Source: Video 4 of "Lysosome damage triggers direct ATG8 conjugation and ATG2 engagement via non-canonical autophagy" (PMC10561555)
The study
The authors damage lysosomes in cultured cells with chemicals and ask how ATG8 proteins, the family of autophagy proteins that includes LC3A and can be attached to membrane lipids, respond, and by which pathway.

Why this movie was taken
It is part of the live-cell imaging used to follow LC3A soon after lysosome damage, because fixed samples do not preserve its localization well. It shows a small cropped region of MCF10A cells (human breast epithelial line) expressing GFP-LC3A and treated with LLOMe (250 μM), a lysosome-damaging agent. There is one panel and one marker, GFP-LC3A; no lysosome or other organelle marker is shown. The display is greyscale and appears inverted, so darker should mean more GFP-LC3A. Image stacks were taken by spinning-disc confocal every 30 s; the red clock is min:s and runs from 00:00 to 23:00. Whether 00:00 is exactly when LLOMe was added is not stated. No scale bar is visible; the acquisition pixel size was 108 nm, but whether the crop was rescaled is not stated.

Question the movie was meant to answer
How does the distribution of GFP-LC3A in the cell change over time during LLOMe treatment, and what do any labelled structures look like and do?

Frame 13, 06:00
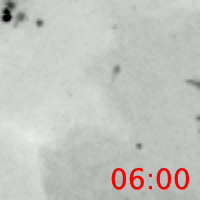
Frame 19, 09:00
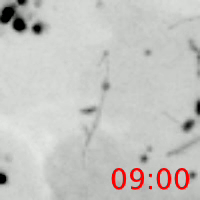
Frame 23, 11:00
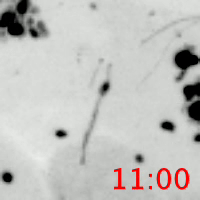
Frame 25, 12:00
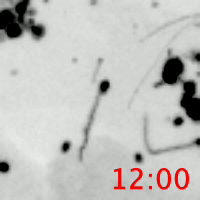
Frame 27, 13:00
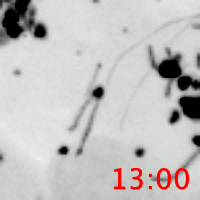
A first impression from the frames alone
LC3A-coated membrane becomes a network of long, fast tubules instead of staying as dots or rings. Frames: a tail appears on the central body at 06:00 and is several times longer by 09:00. From 09:30 to 23:00, tubules in the right-hand cell grow, bend, withdraw and regrow within 30-60 s. Knowledge: LC3 marking a closing phagophore would normally look like dots, cups or rings, whereas lysosomes and autolysosomes can tubulate. Inference: LC3A is probably attached directly to a pre-existing lysosomal limiting membrane, which motors then draw out. The membrane is not identified here.

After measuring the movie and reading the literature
LC3A-coated tubules grow from dots after lysosome damage
After lysosomes are damaged, some dots coated with the protein LC3A send out thin tubules several micrometres long that grow, bend and withdraw within a minute; this is real, and it is what the source paper reports, with the added result that the tubules lack the lysosomal membrane protein LAMP1.

The first reader saw LC3A-coated bodies turn into long moving tubules. That is correct for some bodies. The central body, the one tracked at onset (1 of 1), is a faint dot that gains a tail at 06:00; body-to-tip distance is 11, 25, 34, 52, 70 and 78 pixels in successive 30 s frames, reaching about 5 um at about 1.6 um per minute (scale from Fig. 2E). A second tail later bends and retracts, and a neighbouring tubule shortens and regrows within a minute. At 16:00 only 2 of 6 separate bodies counted by eye have a tail, and a few faint lines have no visible body. 'Network' is not shown. Bodies saturate in the display, so their size is unreliable.

By eye, four of five other movies show tubules, all with LLOMe; the one GPN movie does not. Video 4 appears to be cut from Video 3, so these are not all independent. My automated counts did not reproduce this: they rose more with GPN than LLOMe, and also missed tubules plain to the eye, so I rejected them.

The interpretation is partly supported. The movie has no membrane or motor test. In the paper, puncta carry LAMP1, lysosome pulldowns contain lipidated LC3B without ATG13, and lipidation requires ATG16L1 K490. Nocodazole almost abolishes tubules. Against the first reader, the tubules are LAMP1-negative, which meets one of the stated refutation criteria. I read it as a limit, because LRRK2-driven lysosomal tubules also lack LAMP1. Continuity with the lysosomal membrane, and pulling by motors, are inferred. I found no test of the tubules themselves in K490A or SopF cells; those panels score lipidation and puncta. LRRK2 inhibition hardly changes tubule number although it removes Rab10 phosphorylation, and tubules form without ATG13, which weakens LYTL and canonical autophagy. Vps34 inhibition lowers the plotted mean by about half, so some Vps34 contribution remains open.

Nothing here is new. The source paper names the tubules in its abstract, shows this sequence in Fig. 2E, and draws the same model in Fig. 4I. The observation is confirmed and already reported, so interest is low.

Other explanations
1. A different LAMP1-negative membrane (endosome, ER or recycling tubule) touching the body and acquiring LC3A. For: no LAMP1, no EM, some tubules without a visible body. Against: displayed tubules start at LAMP1-positive puncta. About 10%.
2. LYTL (LRRK2/JIP4) as the main driver. For: LLOMe-induced, LAMP1-negative, microtubule-dependent, LRRK2 recruitment CASM-dependent. Against: MLi2 barely changes tubule number (about 1.1 against 1.3 per cell, Fig. 2H) although it removes Rab10 phosphorylation (Fig. S2C). About 6%.
3. TBC1D15 regeneration or autophagic lysosome reformation. For: LC3-linked tubules after damage; Vps34 IN-1 lowers the plotted mean (about 0.7 against 1.3), which leaves some Vps34 contribution open. Against: ATG13 KO cells still form tubules, and the authors say TBC1D15 tubulation needs canonical autophagy and is later. About 3%.
4. Phagophore. Against: ATG13 KO result. About 1%.
5. Display or focus artefact. Against: discrete lines growing over consecutive frames, repeated in other movies. Under 1%.

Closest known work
Nearest: PMC10561555 (source; opened): same movie, same observation, same model, plus LAMP1, nocodazole, ATG13 KO and MLi2 tests. Nothing is left as new.
PMC11983544 (CASM review 2025; opened): damage yields CASM-dependent tubules lacking LAMP1, attributed largely to LRRK2, unlike the source's MLi2 result; contrasts TBC1D15 tubulation.
PMC12459091 (JIP4/RILPL1, JCB 2025; opened, search passages only): LLOMe tubules on microtubules; differs in LRRK2-transfected U2OS cells, 2 h LLOMe, JIP4 as marker.
PMC11188082, PMC10481663, PMC10548167: seen in search results only. Bonet-Ponce 2020, Bhattacharya 2023, Eguchi 2024, Bentley-DeSousa 2025: known only as cited in opened papers.

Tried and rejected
Automated skeleton counts went against a simple increase: V3 gave 55 objects at 00:00 and 69 at 23:00, GPN-treated V2 rose from 6 to about 49-61, and LLOMe-treated V1 stayed at 5-14. Taken literally this favours GPN over LLOMe. I discarded them because they missed tubules plain to the eye in V5 and V6 and score chains of dots; they support no comparison either way. The test of whether V5 and V6 are crops of V3 returned no output. Path lengths after about frame 28 were dropped because crossing neighbours merge. The TBC1D15 paper was not found in a search.

